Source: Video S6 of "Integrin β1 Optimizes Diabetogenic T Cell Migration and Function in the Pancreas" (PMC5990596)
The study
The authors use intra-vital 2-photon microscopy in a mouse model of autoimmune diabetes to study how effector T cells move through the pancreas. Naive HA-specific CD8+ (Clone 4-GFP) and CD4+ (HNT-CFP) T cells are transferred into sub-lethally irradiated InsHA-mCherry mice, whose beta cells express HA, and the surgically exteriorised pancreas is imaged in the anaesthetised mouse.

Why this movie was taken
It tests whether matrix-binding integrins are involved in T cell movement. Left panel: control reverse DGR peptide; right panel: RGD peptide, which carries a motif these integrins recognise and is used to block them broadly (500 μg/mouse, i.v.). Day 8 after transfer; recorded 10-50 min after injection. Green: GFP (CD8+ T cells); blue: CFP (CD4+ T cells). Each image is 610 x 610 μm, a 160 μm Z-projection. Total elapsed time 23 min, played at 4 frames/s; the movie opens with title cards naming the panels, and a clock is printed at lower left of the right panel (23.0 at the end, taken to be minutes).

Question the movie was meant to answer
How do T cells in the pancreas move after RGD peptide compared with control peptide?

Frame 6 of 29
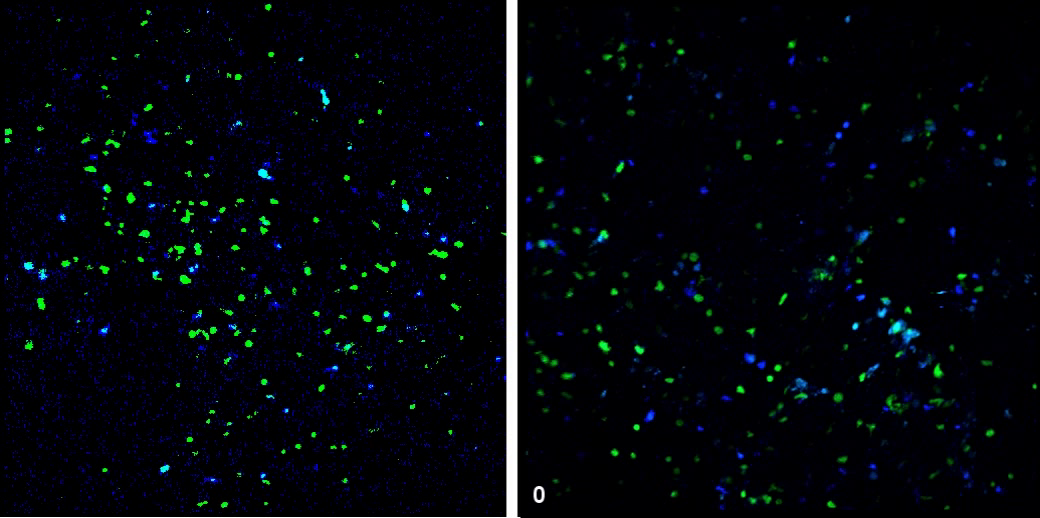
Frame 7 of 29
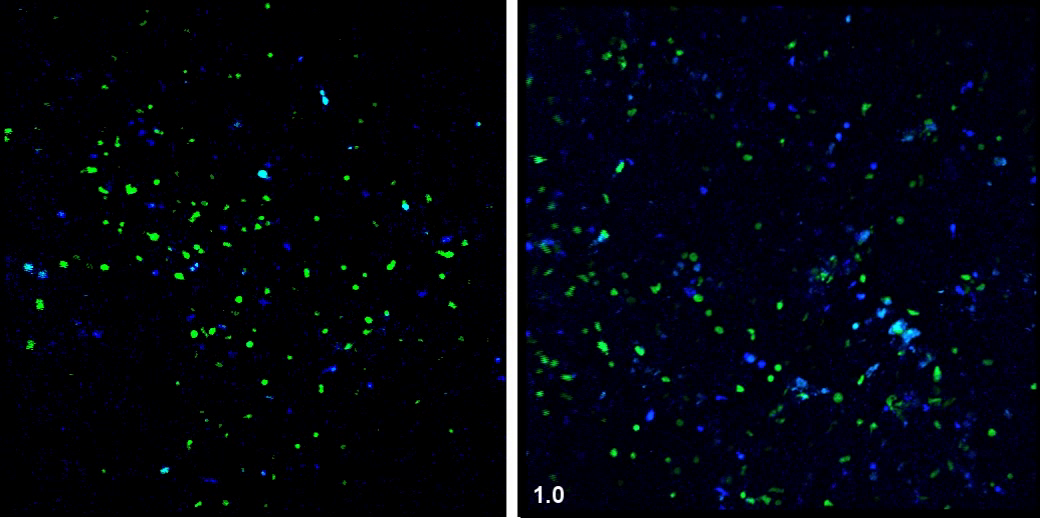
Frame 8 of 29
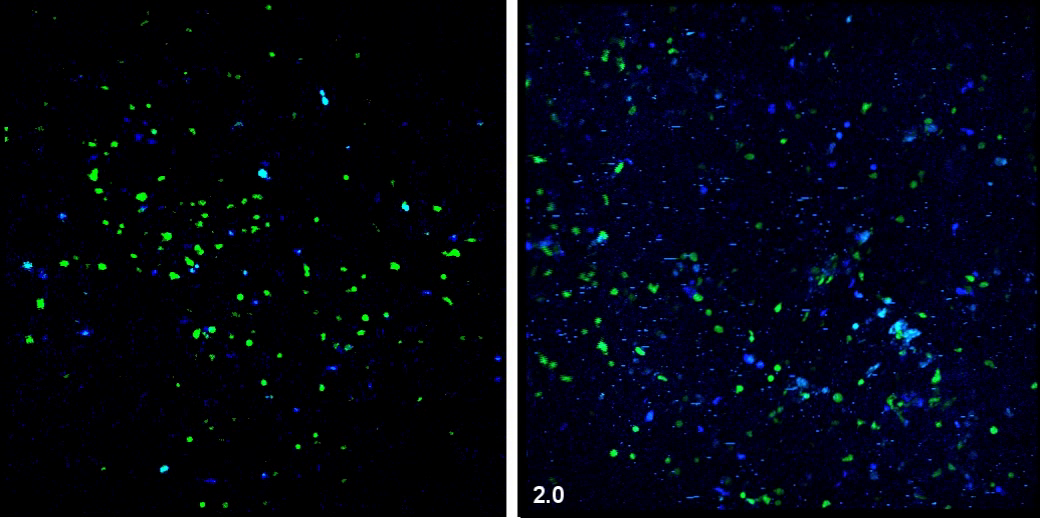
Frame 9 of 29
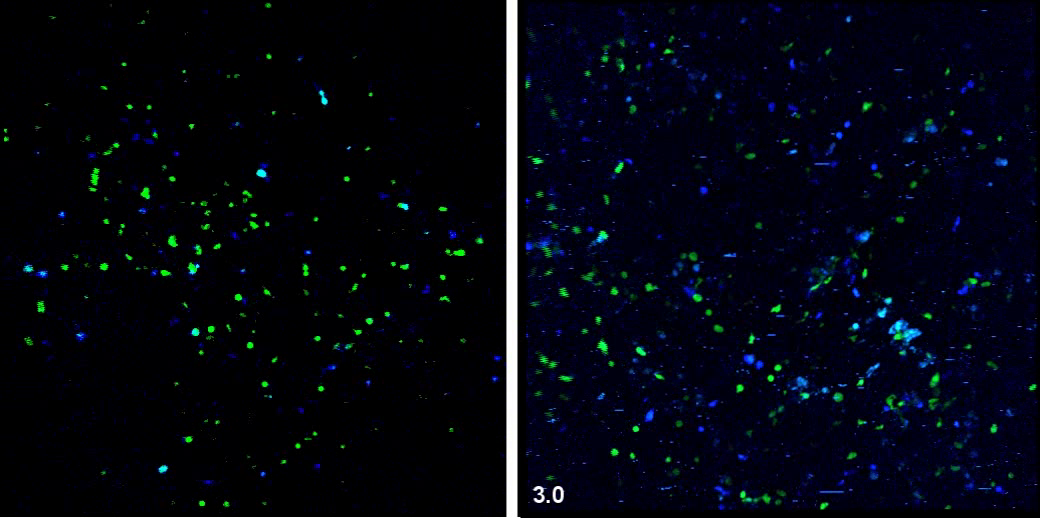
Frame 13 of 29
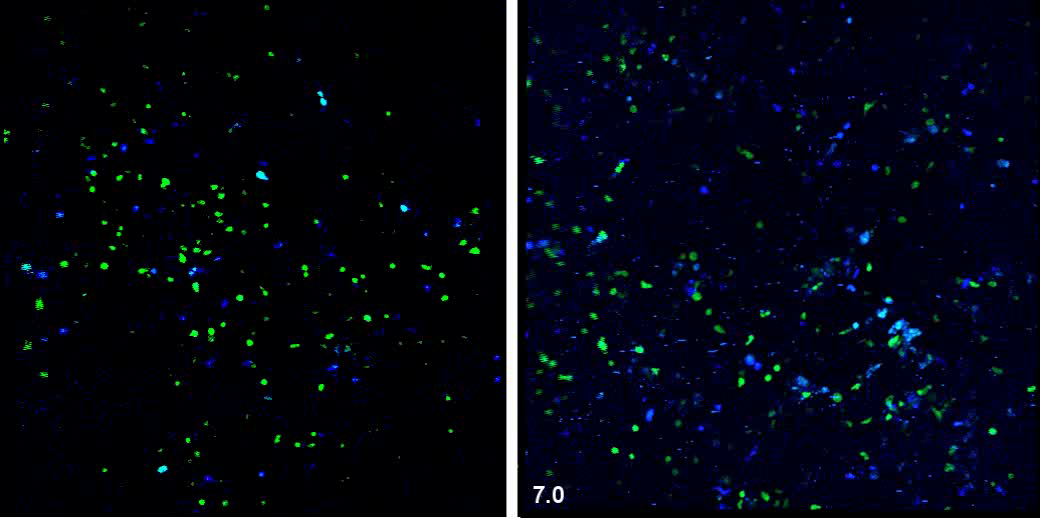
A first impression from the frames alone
RGD shifts cells from crawling to holding position but leaves a slow, directional minority. Seen: control CD8+ and CD4+ cells relocate in every interval. Most RGD-treated cells stay near their starting sites, yet some still creep in one direction at about 3–6 μm/min by my approximate tracking. Known: RGD should compete for αv and α5β1 integrins but largely spare LFA-1 and most collagen-binding integrins. Inference: traction is partly matrix-integrin dependent, with a residual mode (squeezing, other adhesion or incomplete blockade). One region per mouse and no pre-injection baseline leave regional differences open.

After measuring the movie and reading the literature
RGD panel: crawlers slower, not clearly more parked
In one pair of pancreas recordings, about two thirds of tracked CD8 T-cell intervals show almost no movement with either the control or the integrin-blocking peptide, while cells that do crawl go about half as fast after the blocker; the slowing is already published, and one region per treatment cannot show that the blocker leaves the parked share unchanged.

The test that would decide whether RGD parks cells, the same field before and after injection, does not exist in these files, and the one comparable movie (S5, anti-beta1) goes against a constant parked share. What follows describes one region per treatment.

The first reader saw control T cells relocating in every interval and RGD-treated cells mostly holding position, with a slow directional minority. The minority is real; the contrast is overstated. Of CD8 4-min windows, 308 of 488 in the control and 361 of 556 under RGD show net movement below 1 um/min; for CD4, 119 of 165 and 336 of 439. Over 12 min, 53 of 79 and 62 of 102 CD8 tracks stay within 8 um. Sampled still control objects are mostly stable round GFP cells. The eye follows a few fast streams in the control.

Cells that move are slower under RGD: median 5.4 against 2.7 um/min (158 and 143 CD8 windows), and 4.8 against 2.5 for CD4 (41 and 77). Scaling control rates by 0.45 roughly gives the RGD distribution, so a separate crawling mode is not needed. Drift is negligible, settings matter little, and the tracker detects simulated arrest.

Several measures lean against an equal parked share. Spots persist more under RGD at 1-4 min, which slowing explains, and also at 20 min (0.30 vs 0.23 CD8; 0.36 vs 0.18 CD4), which may not be slowing. Whole-track directionality (0.58 vs 0.65) and the MSD exponent (1.42 vs 1.63) are lower. In S5 anti-beta1 slows movers (5.0 to 2.9) and also raises parked windows from 31 of 178 to 55 of 127. The DGR field is unusually parked for a control, which could hide a shift.

Nor can the slowing be credited to RGD from this movie: untreated S1 and S4 movers run at 2.8 and 3.0 um/min. The credit comes from the paper. Fig S6 shows reduced velocity in both T-cell types over 4-5 mice per condition, with fast cells remaining and one CD8 movie unchanged; Fig S5C shows same-field slowing by anti-beta1; the text allows for compensatory mechanisms. Many still cells are ordinary in this tissue: arrest coefficients 47-59% (PMC5778106). The nearest speed-class result is RGD making skin Tregs static (PMC8143438).

Judgement: integrin block slowing crawlers is likely (about 80%) and published. A parked share indifferent to RGD is an untested idea (about 15%). Cause and mechanism are not shown here.

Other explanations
1. RGD also parks cells, the first reader's reading (about 40% as a general effect, on top of slowing). For: S5 parked windows rise from 31 of 178 to 55 of 127; long-lag persistence and net<0.5 share are higher under RGD here; RGD makes skin Tregs static (PMC8143438). Against: net<1 is 308 of 488 vs 361 of 556, and stopping half of the DGR movers would give about 0.79, outside the RGD CI (arithmetic on). That excludes a large shift relative to this control only; this control is unusually parked (8-min persistence 0.48, against 0.09 isotype and 0.24 in S1 and S2), so a real shift could be hidden.
2. Region or mouse difference drives this pair's effect size (about 35%). For: untreated mover medians range 2.8-4.1 um/min; DGR movers run in a few collective streams. Against: replicated drop in Fig S6.
3. Tissue state such as cooling, perfusion or anaesthesia (about 15%). For: would slow all movers. Against: mover speed steady early vs late (5.5/5.3 and 2.8/2.6). No perfusion readout in the movie; untested.
4. Tracking, display or drift artefact (about 5%). Against: sweep, synthetic recovery, low drift. A wrong time base in the left panel is untested (clock only on the right; caption says 23 min for both).
5. A separate integrin-free crawling mode in the RGD minority: untested; a scaled-down control distribution is enough.

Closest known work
Nearest: PMC8143438 (opened), RGD vs RAD peptide on Tregs in inflamed skin: mean speed 3.0 to 1.4 um/min, cells under 2 um/min 20% to 65%, static class grows at 24 h, subtler at 48 h. Same: RGD peptide, intravital, split by speed. Differs: Tregs, skin, clear growth of the static class.
PMC5990596 (source, opened): same movie, mean velocity and MSD; no parked/moving split.
PMC7393769 (opened): altered fibronectin slows Th1 cells in inflamed skin; cites alphaV-integrin block causing Th1 arrest. Differs: matrix target, skin.
PMC5778106 (opened): same model, arrest coefficients 47% (CD8) and 59% (CD4) in untreated exocrine tissue; no integrin block.
PMC5063845 (review, opened): integrin-dependent vs squeezing motility.
Left as new: only the description that in this one pair the mover speeds separate while the parked shares do not clearly separate. It does not repeat in S5.

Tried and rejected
Nearest-neighbour linking at 8 and 12 px replaced by velocity-predicting, gap-closing links and a tracker-free persistence score. First S5 run failed because a leading frame without usable cells was included; rerun from the next frame. My first version stated an equal parked share without listing the long-lag and never-left-6-um measures that lean the other way; added, and a smoothed 12-min confinement test was run: CD8 53 of 79 vs 62 of 102, CD4 18 of 27 vs 61 of 81, intervals overlapping, so neither equality nor a shift is established. Debris or autofluorescence as the still DGR objects: five of six sampled look like stable round cells; dead or unhealthy cells not excluded. A fade of movement under RGD (mover share 0.33 early, 0.20 late) was dropped because DGR also falls (0.37 to 0.29). S4 baseline is coarse.

